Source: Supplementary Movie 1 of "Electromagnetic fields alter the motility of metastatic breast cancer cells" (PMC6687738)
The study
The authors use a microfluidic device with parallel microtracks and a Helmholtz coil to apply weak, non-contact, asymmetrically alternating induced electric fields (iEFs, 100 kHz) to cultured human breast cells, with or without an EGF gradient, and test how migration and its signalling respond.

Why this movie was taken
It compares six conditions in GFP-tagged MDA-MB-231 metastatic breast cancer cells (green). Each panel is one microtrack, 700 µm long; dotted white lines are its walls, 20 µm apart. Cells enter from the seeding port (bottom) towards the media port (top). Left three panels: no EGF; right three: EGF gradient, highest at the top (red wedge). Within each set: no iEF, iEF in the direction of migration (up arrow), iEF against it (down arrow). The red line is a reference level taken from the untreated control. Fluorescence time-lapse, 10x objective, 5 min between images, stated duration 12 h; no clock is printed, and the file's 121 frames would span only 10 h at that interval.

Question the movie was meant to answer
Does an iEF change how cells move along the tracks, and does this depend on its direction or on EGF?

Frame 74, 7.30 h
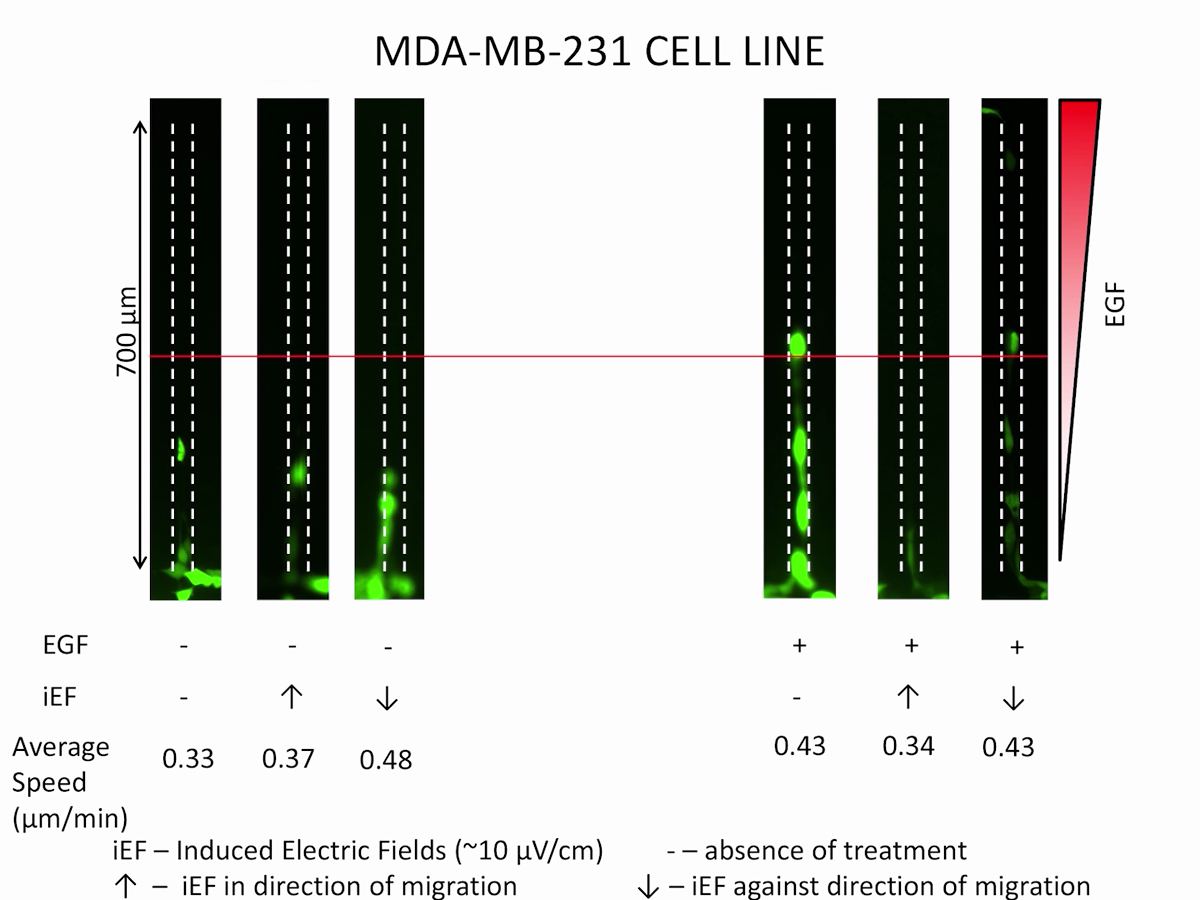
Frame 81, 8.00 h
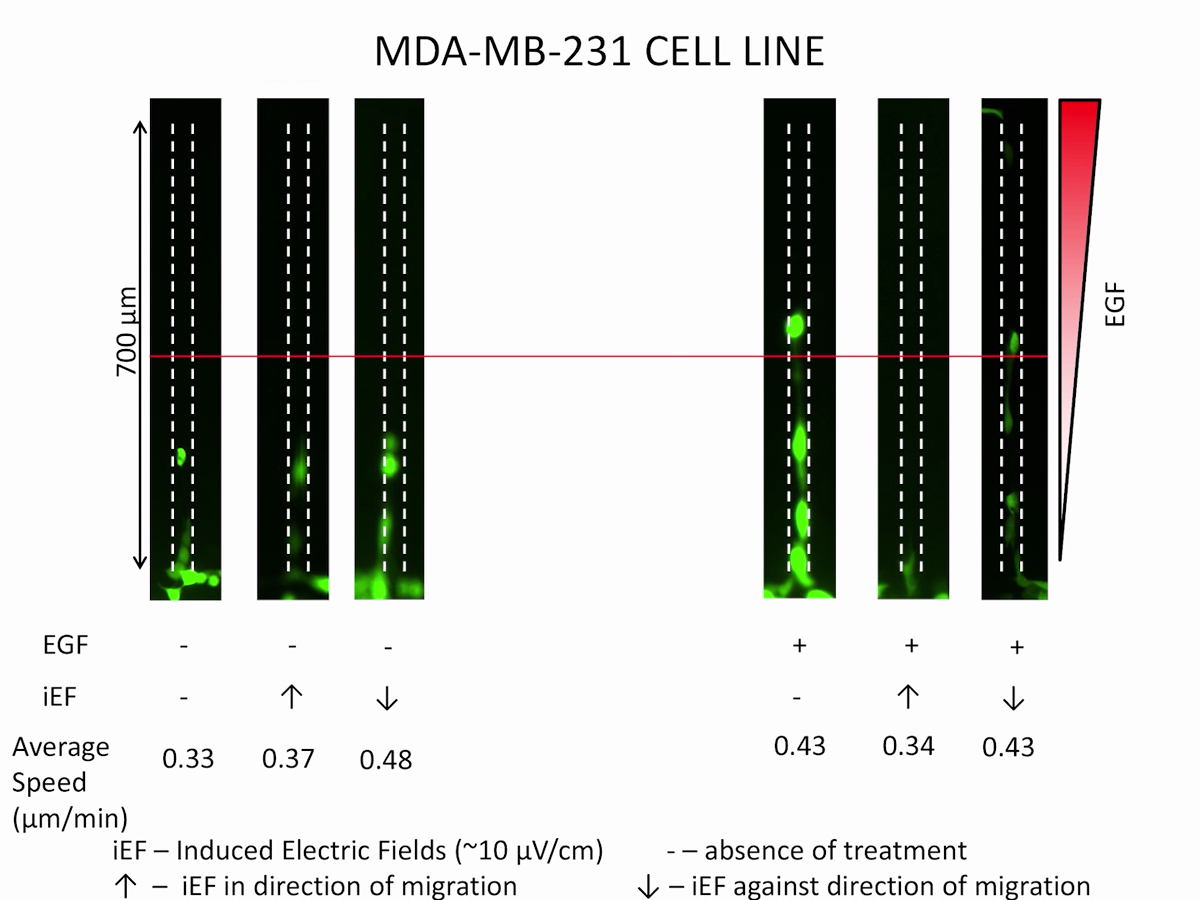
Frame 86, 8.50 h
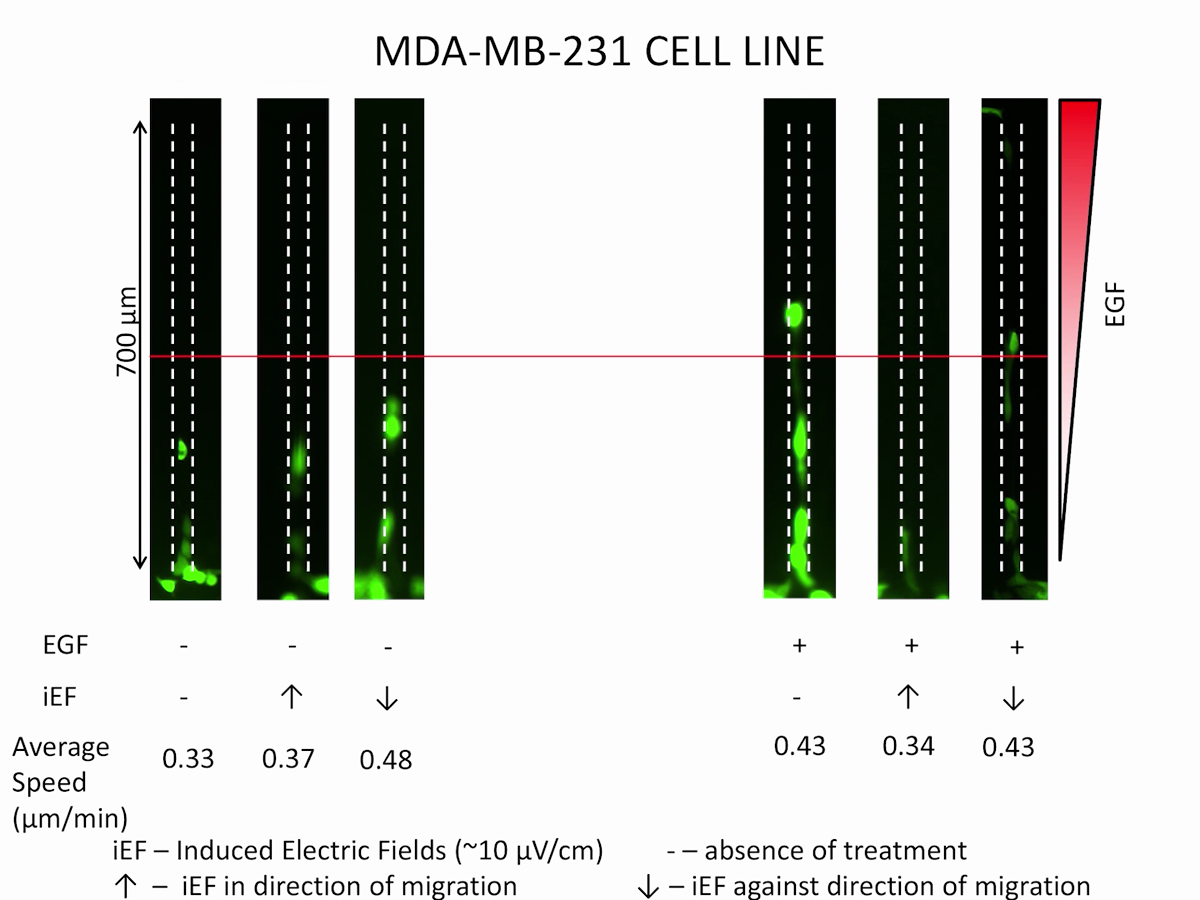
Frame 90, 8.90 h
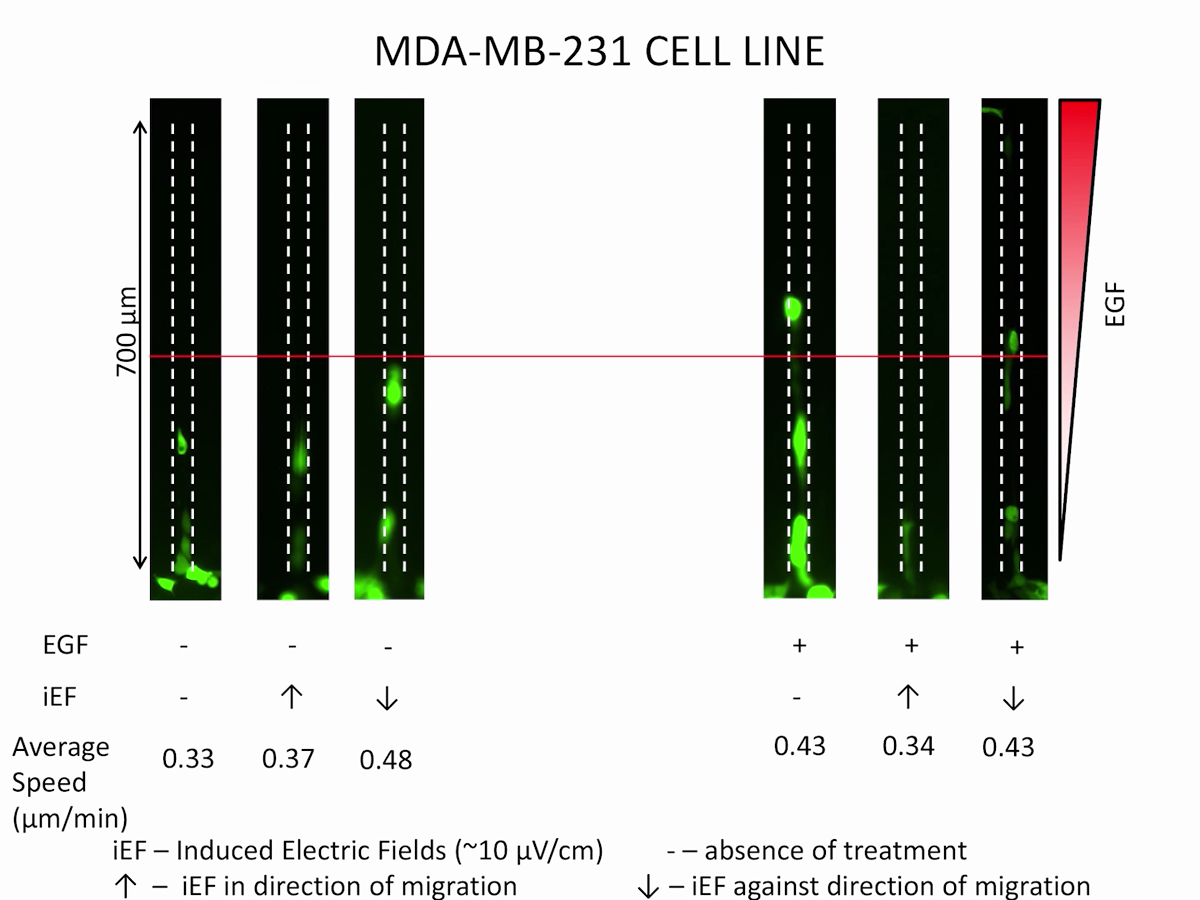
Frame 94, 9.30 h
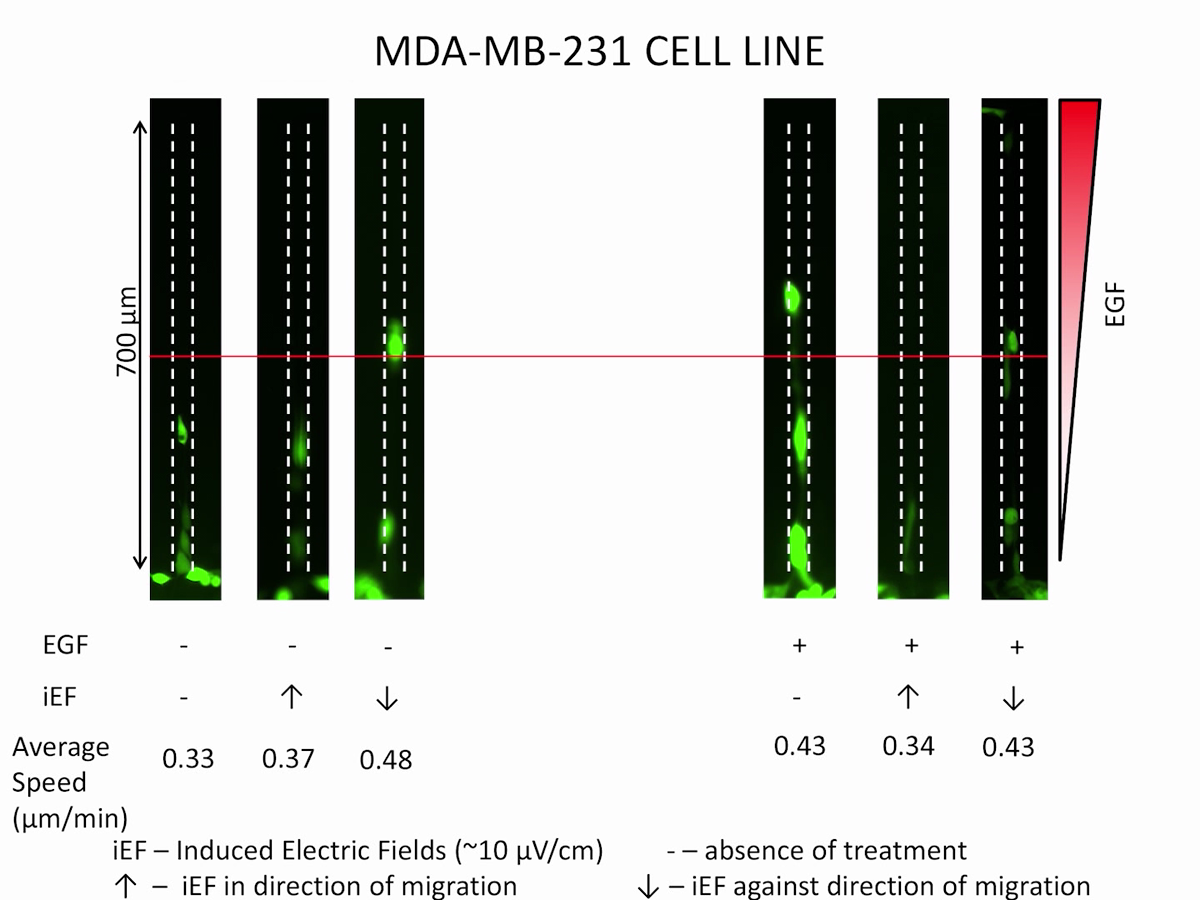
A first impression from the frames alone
Slow, stalled pair switches to a sustained run several times faster than the listed average. Seen: after hours of little progress, the pair climbs almost without pause from about 7.3 h and crosses the reference line by 9.30 h, reaching about 2.5-3.5 µm/min on the arrow scale against a listed 0.48. The body stays compact and leaves no long tail. The follower near the port does not join in. Inference: possibilities are a low-adhesion or blebbing mode, a cell pushing another body, or drift of a detaching cell. The selective response argues against a field effect acting equally on all cells. Much of this track's lead comes from this one event.

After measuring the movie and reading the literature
One cancer cell sprints, then appears to burst
In one of six tracks, a breast cancer cell that had barely moved for hours began to advance, tripled its pace as its link to the cells behind it parted, and sped up for about another hour and a half until it appeared to burst, spilling its fluorescent protein along the track.

This is one cell in one of six panels, with no second movie, so no claim about cause or field can be tested. Within that limit the run is real. In the no-EGF track with opposing field, a bright cell and a dimmer round body ahead of it barely advanced for hours. Front speed then rose from 0.03 px/min (frames 60-70) to 0.38, 1.20, 1.44 and 1.95 px/min (frames 90-95). Its best hour, 1.70 px/min, is more than twice that of the other four usable tracks (0.49-0.75). The arrow and the drawn walls disagree 1.6-fold, so the fast phase is 1.9-3.05 or 1.2-1.9 um/min, mostly below the reader's 2.5-3.5.

A first reading, that release of the rear link set the run off, failed its test. The front moves from frame 71 (7.0 h), but the link below the body keeps its brightness until frame 77 and falls only in frames 78-81 (7.67-8.0 h). The parting does coincide with the tripling of speed, and the cell keeps accelerating for about 1.5 h more, which recoil alone would not give. Whether the parting helped the cell or the faster cell broke the link is unknown.

The run does not fade; it ends in apparent rupture, which the reader missed. Between frames 94 and 95 the body's GFP spreads both ways along the track with its sum preserved, and about half is then lost. A search of all panels and frames finds no second event of this kind: 168 newly lit rows here, at most 35 in the others. The front body keeps its fluorescence and stays put, so it was probably sealed and moved by the cell behind it (inference).

The plume is a natural tracer. It is centred near the cell and has not moved up the track ten minutes later, where flow at run speed would shift it 15-20 px. Drift is therefore unlikely, though this tests flow only after rupture, and the fit in fact moves toward the port, perhaps through port glow. The follower retreats from frame 94, one frame before the plume is visible, so it is not shown to respond to the rupture.

The paper plots whole-track mean speeds (Figs 2, 3, 7, 8). It lists dividing and non-moving cells as excluded, but not dying ones. Faster movement of cells leaving a group in channels is known (PMC12410839). What remains new is the sequence of run, parting and rupture, in one cell. The practical point is modest: this panel's lead comes from one run of about two and a quarter hours by a cell that then probably died.

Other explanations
1. Passive drift (about 8%). Test available: released GFP as tracer. Plume centre 351 px at frame 95 (CI 350-352) against body 346 in frame 94. At frame 96, ten minutes later, 366-372 (CI across baselines 359-387): no upward shift, where flow at run speed predicts 15-20 px up. Limits: this tests flow only after rupture; the later plume is faint and port glow may pull the fit down; the downward shift itself is unexplained; frame 97 is too uncertain and its CI (334-399) does not exclude upward flow. Bead test not possible.
2. Release of rear tension as sole cause (about 10%). Against: onset precedes link thinning; speed rises for about 1.5 h afterwards, whereas recoil should fade. For: tripling of speed at parting.
3. Bleb-based or low-adhesion mode (about 20%, overlaps with an active run). For: compact shape, rounded front. Against: lobe did not drain on rupture (resealing possible); lobe already separate and round in frame 1; far below 17 um/min of stable-bleb cells. Needs actin and adhesion markers.
4. Field-triggered run (about 10%). For: pro-migratory condition. Against: n=1; follower in the same field stayed. Field-off runs cannot be counted here: one control track, 0 such runs, which has no power.
5. Run and rupture linked by prior damage (about 15%). For: rupture directly after peak speed. Untestable with one event.
6. Splice or blend at frame 95 (about 3%). Against: other panels change by about 1-3% and do not trip the detector.
7. Dropped frames inflate single jumps, but the run survives the corrected clock.

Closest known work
Nearest: PMC12410839 (opened by keyword). Same: cells leaving a strand in microchannels move faster than those left behind (about 20 um/h difference; up to about 50 um/h in 6 um channels). Differs: here 72-180 um/h by scale, movement starts before the link parts, speed keeps rising, and rupture follows. What is left as new is only that sequence, in one cell.
PMC4328143 (opened by keyword): stochastic switch to fast stable-bleb motility in zebrafish progenitors, 17 um/min. Same: sudden persistent run, rounded front. Differs: about ten-fold faster; different cells.
PMC7985374 (opened by keyword): MDA-MB-231 singles and doublets in channels, fastest quarter above 0.434 um/min. Same line and doublets. Differs: no stall-to-run switch or rupture in the passages read.
PMC11806051 (opened by keyword): strong direct-current fields slow MDA-MB-231 in microchannels. Same line and channels. Differs: field type, opposite effect.
PMC6294780, PMC8167089 (not opened; openings): rupture in pyroptosis and ferroptosis.

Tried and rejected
Claim that release triggers the run: withdrawn, because the a check link measure included the body and the corrected one shows movement about 40 min earlier. First front tracker picked up wall dashes (front values discarded). EGF column 'Ec' and the EGF+opposing slope in a check not used. Plume fits after frame 97 unusable. Diffusion coefficient of the plume not derived, as rupture time within the gap is unknown. Absolute scale unsettled. The detector in a check finds the one event that can be seen; it has no second known rupture to be checked against.

